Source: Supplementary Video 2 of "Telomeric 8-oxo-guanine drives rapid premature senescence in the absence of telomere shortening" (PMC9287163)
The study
The authors use a light-activated tool to make the oxidative DNA lesion 8-oxo-guanine only at telomeres in cultured human cells, and test how the cells respond. A dye-binding protein fused to the telomere protein TRF1 (FAP-mCerulean-TRF1) produces singlet oxygen when the dye MG2I and 660 nm red light are given together.

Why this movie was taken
It is one of a set of live recordings made to follow nuclei through division and interphase and score micronuclei. The cells are hTERT-expressing human BJ fibroblasts carrying FAP-TRF1, treated with dye plus light for 5 min. Red is a fluorescent histone H2B marking chromatin (called H2B-mCherry in the methods, H2B-RFP in the text). Left panel: red over transmitted light (DIC); right panel: red alone, same field. 20x objective. The printed clock runs from 325.05 to 510.05 min; its zero point is not stated. The methods give one image every 4 min, but the clock and frame count suggest about 5 min. No scale bar.

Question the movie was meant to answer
What happens to the chromatin of a treated cell over this period, including any division, and does a micronucleus form?

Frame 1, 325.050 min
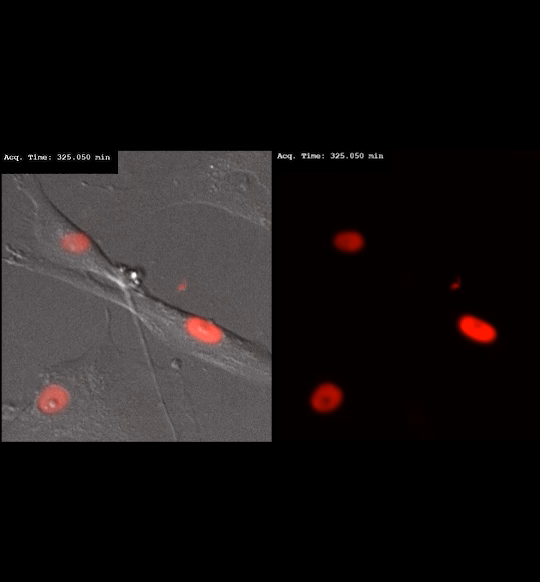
These BJ fibroblasts carry telomeres, TTAGGG repeats bound by shelterin proteins including TRF1, that cap each chromosome end. hTERT maintains telomere length, so any response should reflect damage rather than gradual shortening. The dye and light have made 8-oxo-guanine where FAP-TRF1 sits. In other work with this tool, the lesion impairs telomere replication and triggers damage signalling, and most of the chromatin found in the cytoplasm fits blebbing from interphase nuclei, without more chromatin bridges (PMC11751180). Two routes to a micronucleus are therefore worth watching: chromatin lagging or bridging at anaphase, and chromatin budding from a nucleus between divisions. H2B shows both because it follows chromatin throughout.

All three labelled cells are now in interphase: their chromatin fills smooth, oval nuclei, with H2B-poor gaps in the bright and rounder ones that are probably nucleoli, and the cells remain spread and attached. The nucleus of the elongated cell near the centre carries at least 2.7 times the H2B signal of the upper nucleus. Replicated G2 DNA could at most double it, so higher H2B expression probably contributes. A small, irregular H2B-positive fragment lies beyond this cell's visible edge, so it is more likely debris from another cell than this cell's micronucleus, although a very thin, unseen cell margin cannot be excluded. No labelled cell shows condensed chromosomes, a bleb or division yet.

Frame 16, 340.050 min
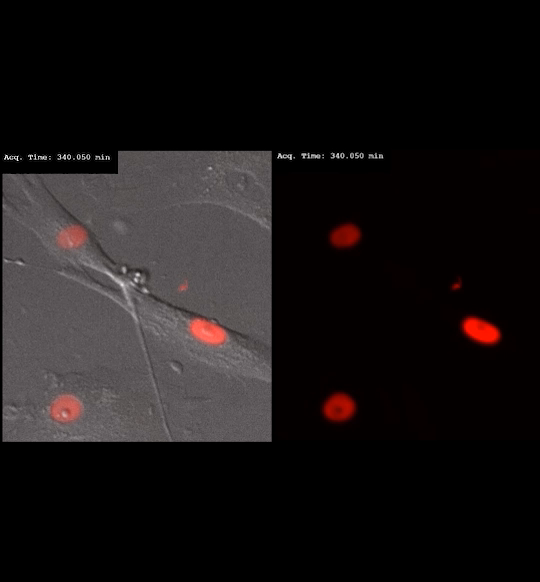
The fibroblasts are still in interphase and are moving rather than dividing. The rounder cell's nucleus advances about half its own diameter in 15 min, running roughly parallel to the elongated cell rather than toward it; the bright nucleus slides slightly along its cell's long axis, and the upper nucleus shifts the opposite way and turns. Their different directions, with the small fragment almost still, rule out simple stage drift. Actomyosin and microtubule motors coupled to the nuclear envelope through LINC complexes probably carry the nuclei as the cells crawl. The process trailing behind the bright nucleus thins to a fibre, consistent with a rear being drawn in during migration.

Chromatin stays smooth and dispersed, and the H2B-poor gap in the rounder nucleus matches a relief feature in DIC, supporting a nucleolus. There is no sign of prophase, so any telomere damage has not yet met chromosome segregation here. The fragment does not follow the bright nucleus, which favours debris on the substrate over a micronucleus.

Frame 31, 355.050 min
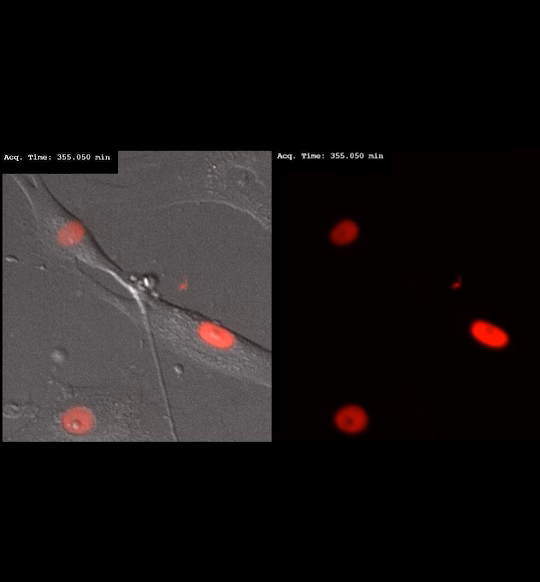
The elongated fibroblast is releasing its rear as it migrates. The fine process that ran back from it beneath the upper cell was continuous until about 345 min. By 350 min its outer part looks like separate beads on the substrate, and its near end has since drawn in toward the cell body. This probably reflects actomyosin tension exceeding adhesion at the tail; the beads may be membrane remnants, or may still be joined to the cell by a thread too thin to see. The bright nucleus keeps advancing away from that tail, so nucleus and rear move the same way. The rounder cell's nucleus travels about half a diameter again but slows steadily, while the upper nucleus mainly turns.

H2B stays evenly dispersed, and the probable nucleolar gaps persist in the bright and rounder nuclei. Nucleoli normally disassemble during prophase, so these cells still look interphase. The main nuclei have shed no chromatin, and the fragment stays put as the bright nucleus moves away, further supporting debris.

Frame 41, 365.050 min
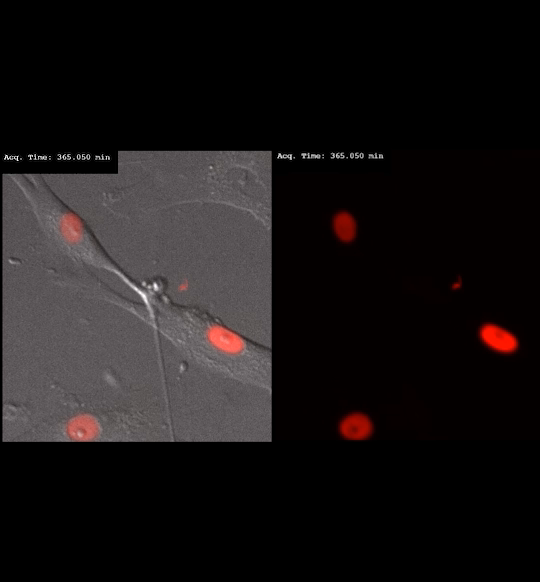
The upper fibroblast is turning its nucleus toward line with its own long axis. The nucleus rotates by roughly 70 degrees in 10 min, most of it in the last 5, going from lying across the cell to within about 30 degrees of its axis. Its outline and area hardly change. Dynein pulling on the envelope along microtubules, together with actin cables along its sides, could turn it this way. Its H2B stays dispersed and smooth-edged, so an intact nucleus is being turned rather than condensed in prophase.

The elongated fibroblast keeps crawling, carrying its nucleus forward by about a quarter of its length. The refractile cluster and the upper cell's process move with it at their contact, while the far part of the thin fibre barely shifts, suggesting that the fibre is anchored there. The H2B fragment still does not follow. The rounder nucleus drifts on, and the nucleolar gaps in both these nuclei persist. No cell has begun division or gained a micronucleus.

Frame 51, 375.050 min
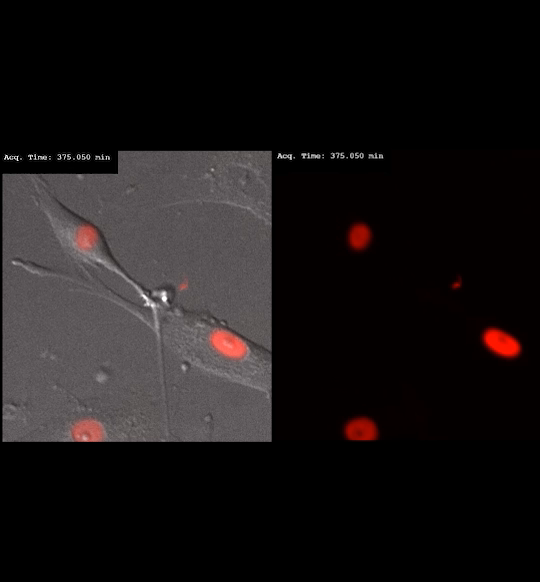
The upper fibroblast has pulled back the end facing away from its neighbour, and its body is moving toward the contact. Between 365 and 370 min the long outer arm shortens to a ragged tip near the nucleus. By 375 min it reaches outward again, with thin strands that are either new protrusions or retraction fibres. The nucleus travels about half its length toward the contact, faster during the retraction, as expected if adhesions failed and stored actomyosin tension carried the body forward. It also becomes shorter and rounder: its area falls by about a tenth and its H2B peaks brighter at 370 min, then partly relaxes, while total H2B is unchanged. A nucleus thickening as the cell contracts would do this, though tilt could contribute. Rounding also precedes mitosis, but the H2B stays smooth, with no condensed chromosomes.

A process at the elongated cell's rear now stands out, ending in a knob already present at 365 min; it is either a thin trailing sheet gathering into a cable or a rear that has extended again. The bright nucleus creeps on, and the H2B fragment stays put. No division or micronucleus has appeared.

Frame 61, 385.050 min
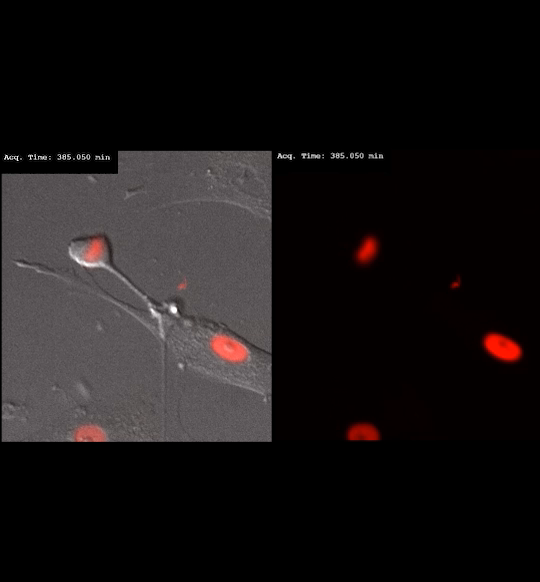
The upper fibroblast is rounding up, most likely to enter mitosis. At 380 min it was still spread, its nucleus slightly turned and shifted outward; by 385 min the outer sheet and strands are gone, the H2B has jumped back toward the contact by about two thirds of a nuclear length, and one thin arm tethers the body there. In other cells CDK1-cyclin B triggers focal adhesion disassembly at mitotic entry so that the margins retract (PMC9106588); actomyosin recoil would then draw the body in.

Its H2B gathers into a narrower, slightly bent bar, off-centre in the body. The peak rises by about 40% and the width falls by nearly a third while total H2B stays the same, as when chromosomes condense and collect toward a metaphase plate. The H2B was smooth at 380 min, so this is fast, but another treated cell of this study goes from a smooth nucleus to a bar in about 10 min. A nucleolus-like relief spot in the nucleus also fades between 365 and 380 min, which fits prophase, though focus could do the same. A flattened nucleus tipped onto its edge is not excluded, because single chromosomes are unresolved. The cell shows no blebs or nuclear fragments, so apoptosis is unlikely.

The other nuclei stay interphase-like as they drift. No separating chromosomes or new micronucleus is visible.

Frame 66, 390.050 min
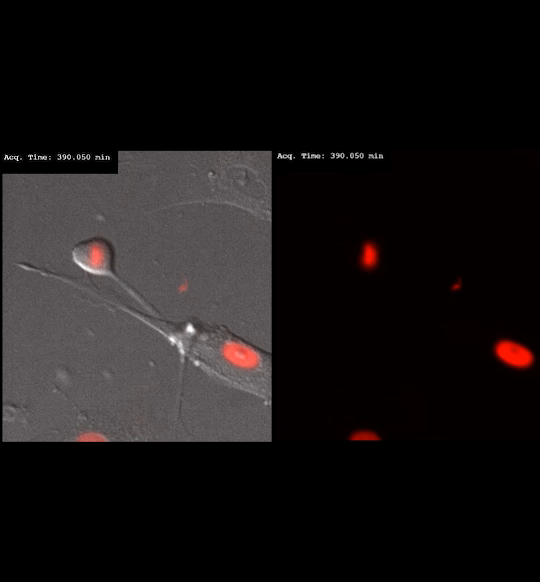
The upper fibroblast stays rounded, and its chromatin looks more like a metaphase plate. The H2B bar has become shorter and narrower, turned by roughly 30 degrees toward upright, and moved nearer the middle of the body. A spindle held and rotated by cortical dynein pulling on astral microtubules would do this. The change strengthens the mitotic reading, although the soft focus hides individual chromosomes and an edge-on interphase nucleus remains possible. Chromatids separating into two masses would settle it. The cell shows no blebbing or nuclear fragmentation, so apoptosis stays unlikely.

The elongated fibroblast is pulling in its rear: the refractile contact region moves forward about twice as far as its nucleus, dragging the near ends of the attached processes while the knobbed tip stays anchored. The upper cell's tether thins as this happens, probably through stretching. The bright nucleus keeps its nucleolar gap, and no new micronucleus has appeared.

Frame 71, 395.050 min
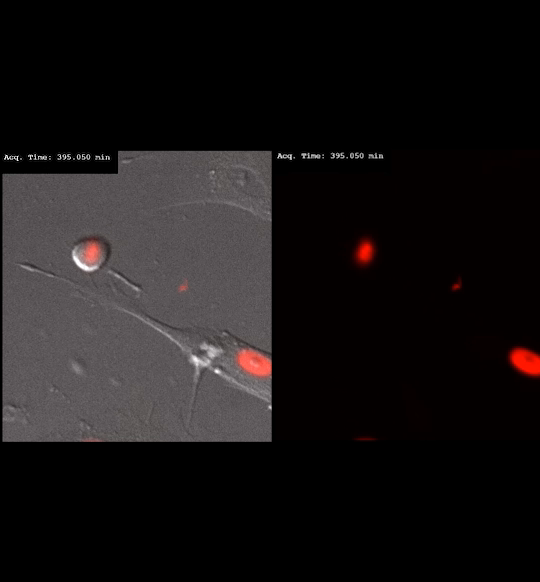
The tether between the upper fibroblast and its neighbour has broken, and both sides recoil. The arm now ends freely about halfway to its former contact, while the upper body changes from a teardrop to a nearly round cell and shifts slightly away. The elongated fibroblast's rear contact region jumps forward about twice as far as its nucleus, suggesting that the stretched link had been holding back a tail pulled by actomyosin. Its knobbed process is still anchored at the tip and lengthens.

With this last broad link gone, cortical tension rounds the upper cell fully, as expected of a mitotic cell, though detachment alone could look the same. Its H2B mass stays single and central, with its total unchanged, but becomes a blunter, slightly tilted oval, its length falling from about 1.6 to 1.4 times its width. A plate turning obliquely or defocusing would do this, so it does not weigh against metaphase; the chromatids have simply not parted. No anaphase separation, blebbing or new micronucleus is visible. The bright nucleus keeps its nucleolar gap, and the rounder nucleus is leaving the field.

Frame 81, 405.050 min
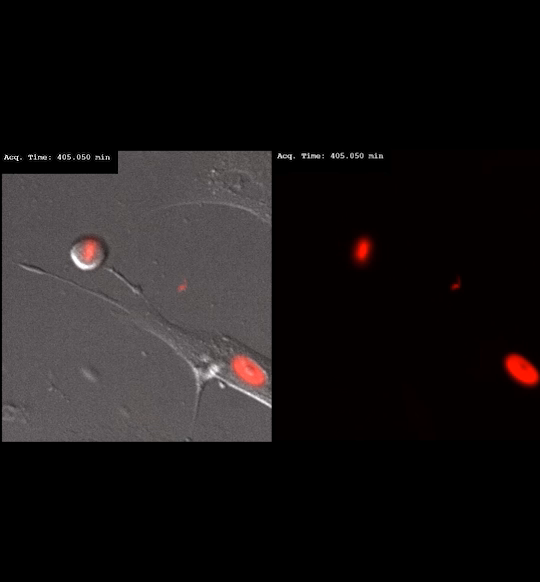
The upper fibroblast is held in what looks like metaphase. Its body stays smooth and round while H2B remains a single mass, again a narrow bar by 400 min, slightly kinked, and little changed at 405 min, with its length about 1.7 times its width. A plate swinging back edge-on would explain the blunter shape at 395 min. A tipped interphase nucleus is unlikely but not excluded, because individual chromosomes are still unresolved. About 20 min as a bar is not unusually long, so it gives no evidence of damage-induced arrest. No anaphase or new micronucleus is visible.

The elongated fibroblast has stopped simply withdrawing its rear. A thin sheet widens back toward the rounded cell, and its edge meets the free arm's tip by 405 min, probably through renewed actin-driven protrusion. Its nucleus first creeps forward, then reverses and turns more steeply while the H2B fragment stays put, fitting a shift in the cell's internal tension. Its nucleolar gap persists. The rounder nucleus has left the field.

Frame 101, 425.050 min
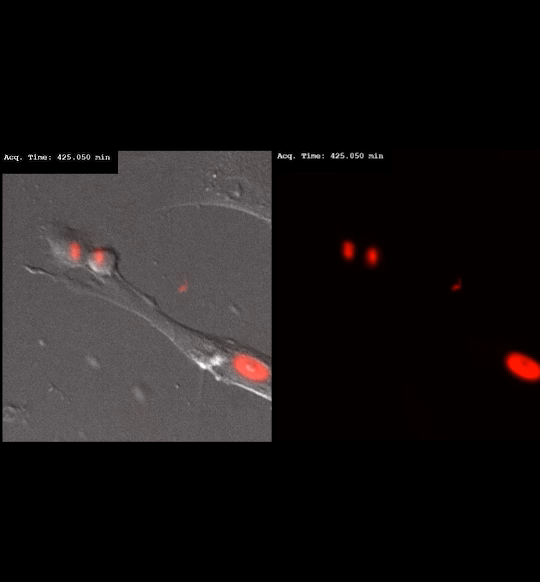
The upper fibroblast has divided. Its H2B remains a single plate at 410 min, but by 415 min forms two masses with a furrow between them, so anaphase and the start of cytokinesis fall within one 5 min gap. Loss of sister cohesion after APC/C activation, spindle pulling and an actomyosin ring would produce this. By 420 min only a narrow neck joins the daughters, and their H2B masses are compact. Each holds about half of the mother's H2B, and together they account for nearly all of it, so segregation was balanced. By 425 min the outer daughter is flattening and spreading while its sister stays round, as adhesions re-form.

About 25 min as a bar gives no sign of prolonged arrest; another treated cell of this study holds its bar for about 20 min. No bridge, lagging chromatin or micronucleus is visible, but defocus at 415 min could hide small fragments, and the H2B balance is too coarse to exclude a piece of about 1%.

The elongated fibroblast's sheet now reaches the inner daughter, while its downward rear process has largely withdrawn, probably after its anchored tip released.

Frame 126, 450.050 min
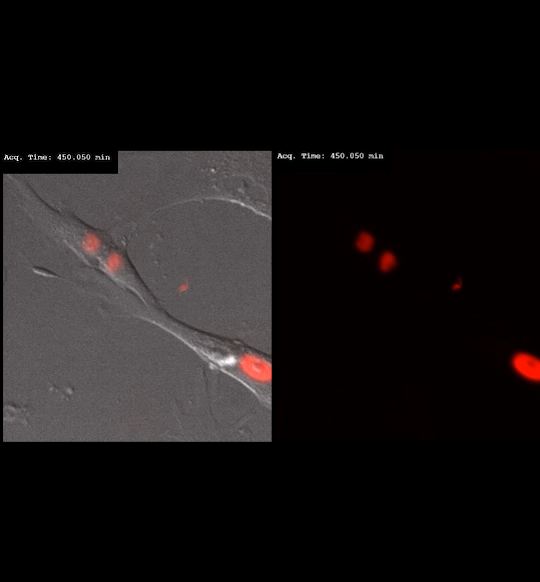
The two daughters are leaving mitosis and rebuilding interphase nuclei. Their H2B masses change from compact bars to broader, rounder and dimmer ones, with total H2B steady, as expected when Cdk1 activity falls, chromatin decondenses and a re-formed envelope imports protein. The outer daughter leads, with a rounded nucleus by 435 min. Its sister is still a bar then, and becomes bean-shaped from 440 min. Spreading probably contributes to this flattening, since the outer daughter also re-spread first. It extends a long process out of the field by 435 min, while the inner daughter flattens along its neighbour. The pair of nuclei swings by about 25 degrees into line with the spread bodies. Abscission cannot be resolved.

Neither daughter shows a chromatin bridge or separate micronucleus. Both nuclei are slightly indented around 445 min, which probably reflects uneven early-G1 reassembly, though a small micronucleus touching either could be missed at 20x.

The elongated fibroblast's nucleus stays almost in place until 440 min and then creeps away again. Its outer rear process thins, leaving a spindle-shaped tip that by 450 min is either isolated on the substrate or joined by a thread too thin to see.

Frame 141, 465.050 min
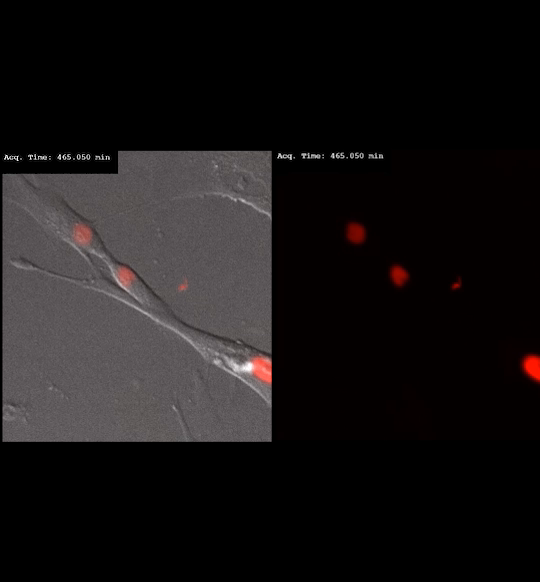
The two daughters are moving apart as they settle into G1. The distance between their nuclei roughly doubles, with the largest step in the last 5 min. The inner daughter's nucleus travels farther, toward the elongated fibroblast, while its sister's moves outward, and the cytoplasm between them narrows. Each daughter probably pulls on new adhesions along this shared axis, helping to stretch any remaining midbody link; abscission still cannot be resolved.

No H2B strand links the nuclei as they separate, which weakens the case for a persistent chromatin bridge, though a very fine one could be missed. The inner nucleus's notch becomes shallower without a separate body appearing, as expected of a nucleus still re-expanding.

Between 455 and 465 min a fingered sheet reaches the spindle-shaped tip and resolves into a continuous process whose knob extends beyond it. The tip was therefore either reconnected or never isolated. This process probably belongs to the elongated fibroblast, whose nucleus is leaving the field. No micronucleus is visible.

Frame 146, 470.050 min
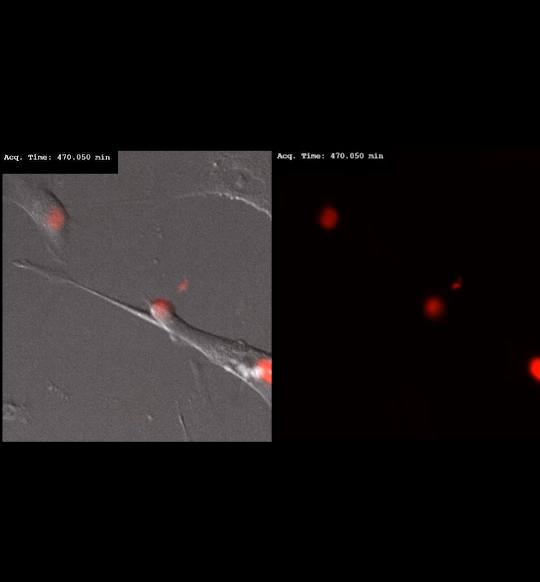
The daughters have snapped apart. The distance between their nuclei more than doubles in 5 min, the inner one travelling about half as far again as its sister, and no broad cytoplasm joins them. Recoil in opposite directions fits a stretched connection failing under actomyosin tension. Abscission of the midbody by ESCRT-III, about 55 min after anaphase was first seen, is plausible, but loss of adhesions or tearing would look similar at 20x.

The inner daughter has contracted into a small rounded body against the elongated fibroblast. Its nucleus becomes round and soft-edged, probably lifted out of focus, and its notch is no longer visible. The outer daughter stays spread, its nucleus near a blunt rear with a faint tail. The knobbed process stays in place, supporting its assignment to the elongated fibroblast.

No clear H2B strand spans the gap, further weakening a persistent bridge. The fragment now near the inner nucleus predates division, so it is not a new micronucleus.

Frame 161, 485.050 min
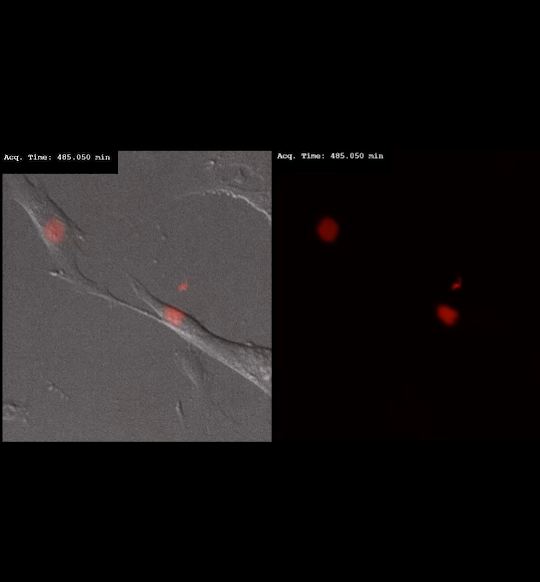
Both daughters are re-spreading and expanding their G1 nuclei after the snap. By 475 min the inner daughter has stretched along the elongated fibroblast and grown its own pointed tail. Its nucleus slides forward, mostly in those first 5 min, then lengthens slightly into a flat-sided oblong with a sharper edge, about 1.4 times as long as wide. This supports the earlier reading that it was rounded up and out of focus; renewed adhesion and actin tension probably flatten it again. The outer daughter's nucleus becomes about 15% larger, rounder and more even as its body widens, while its total H2B stays the same, consistent with continued decondensation and nuclear import as well as flattening.

The knobbed process now pulls in by roughly a quarter of its length, accelerating after 475 min, so its tip anchor has probably let go. The outer daughter spreads back to meet it by 485 min, as the elongated fibroblast's nucleus leaves the field.

Each daughter shows one H2B mass, with no bridge or separate micronucleus, although a small one touching a nucleus could be missed. The inner nucleus stays smaller and more angular than its sister. The old fragment stays put.

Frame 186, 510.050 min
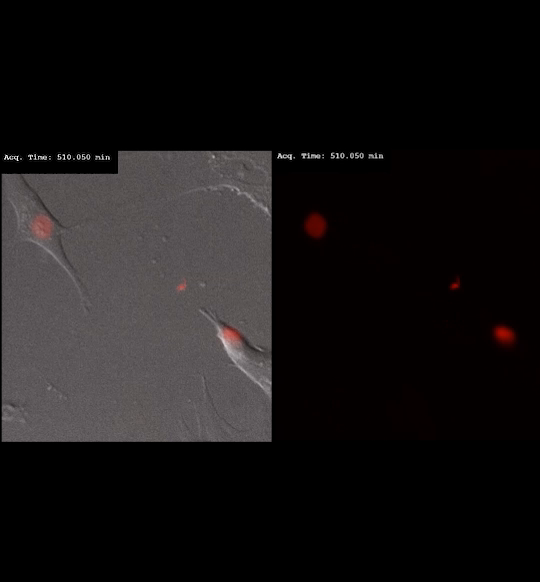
The inner daughter has released its rear and sprung forward, the second of two releases. First, by 495 min, the outer daughter and the long process part: the process retracts to a beaded, frayed tip, and by 505 min it has nearly merged with the body beside the inner nucleus. The pointed tail of the inner daughter stays anchored meanwhile, as its nucleus creeps forward. By 510 min the tip has let go and moved nearly twice as far as the nucleus, which itself jumps about two nuclear lengths. Adhesions failing under actomyosin tension would explain this, and the nucleus's smoother, soft-edged look fits lifting off the substrate.

The outer daughter, its tail now free, shifts gently outward with a larger, dimmer, evenly filled G1 nucleus.

The recording ends with one treated cell divided into two daughters, each with one H2B mass and no visible bridge or micronucleus; the old fragment never moved. In another treated cell of this study, a micronucleus of about 1% of the nuclear H2B first stood clear about 110 min after anaphase, beside a nucleus already lobed. A similar one standing clear should be visible here, but this recording stops about 95 min after anaphase, so a later one, or one still touching the angular inner nucleus, is not excluded. This single division cannot show that telomeric 8-oxo-guanine is harmless.

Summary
In these BJ fibroblasts, chromosomes whose telomeres carry 8-oxo-guanine must be separated and returned to intact nuclei. H2B follows the chromatin through that cycle. At 325 min the labelled nuclei were in interphase and the cells were crawling, carrying their nuclei and releasing their rears, probably through actomyosin tension.

The upper fibroblast withdrew its outer arm by 370 min, reached out again, then rounded up by 385 min as its H2B gathered into a bar with no change in total. Its last broad tether broke by 395 min, and the bar behaved as a metaphase plate until 410 min. By 415 min it had split into two masses with a furrow between them, fitting loss of cohesion, spindle pulling and contractile-ring closure. Each daughter received about half of the H2B.

The outer daughter re-spread from 425 min and its sister followed; their H2B masses broadened and dimmed by 450 min as G1 nuclei re-formed. They moved apart, then recoiled from each other between 465 and 470 min. By 510 min the inner daughter had released its rear and sprung forward, while the outer stayed spread.

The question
One treated fibroblast divided, and each daughter received a single H2B mass, with no visible bridge, lagging chromatin or micronucleus. The frames from 405 to 425 min show the division, those from 425 to 450 min nuclear rebuilding, and those from 465 to 510 min two separate nuclei with only background signal between them. The H2B fragment was present at 325 min and never followed any nucleus, so it is probably debris. No interphase nucleus visibly shed chromatin.

The movie answers the question partly. In another treated cell of the study, a micronucleus of about 1% of the nuclear H2B first stood clear about 110 min after anaphase; one like it would be detectable here, but this recording ends about 95 min after anaphase. A later micronucleus, one touching the angular inner nucleus, or fragments lost to defocus at 415 min are not excluded. Later work with this tool fits most telomere-damage fragments to blebbing outside mitosis, without more bridges (PMC11751180), so one clean division is not surprising. One cell without a matched untreated control cannot give a micronucleus rate or show that the lesion is harmless. The clock's zero is also unstated; if it is the treatment, this cell may have replicated much of its DNA before the damage.

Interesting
The daughters separated abruptly, about 55 min after anaphase was first seen. Migration may tension the midbody and help finish division; human fibroblasts held in suspension and then re-plated can break the bridge by tension without ESCRT complexes (PMC5823655). Slipping adhesions would look similar here. I am sure of the recoil, unsure of abscission. Imaging tubulin and CHMP4B while inhibiting myosin would test this.

The outer daughter spread and rounded its nucleus before its sister, whose nucleus stayed smaller and angular to the end. Spreading may speed nuclear expansion, or mitotic exit may differ between sisters; flattening and focus confound this. I am confident of the order, not the cause. Confocal volumes with a nuclear-import reporter, on adhesive patterns of different sizes, would separate these.

The daughters first lay about 30 degrees off the mother's former axis, then swung into line with it as they re-spread, the inner one back toward the neighbour she had contacted (compare 375, 425 and 465 min). In other cells, retraction fibres keep a memory of the mother's shape and guide re-spreading (PMC7614879), but with one division and a nearby neighbour chance is possible. I am moderately sure of the alignment. Imaging integrins and membrane over many divisions, and cutting fibres by laser, would test it.

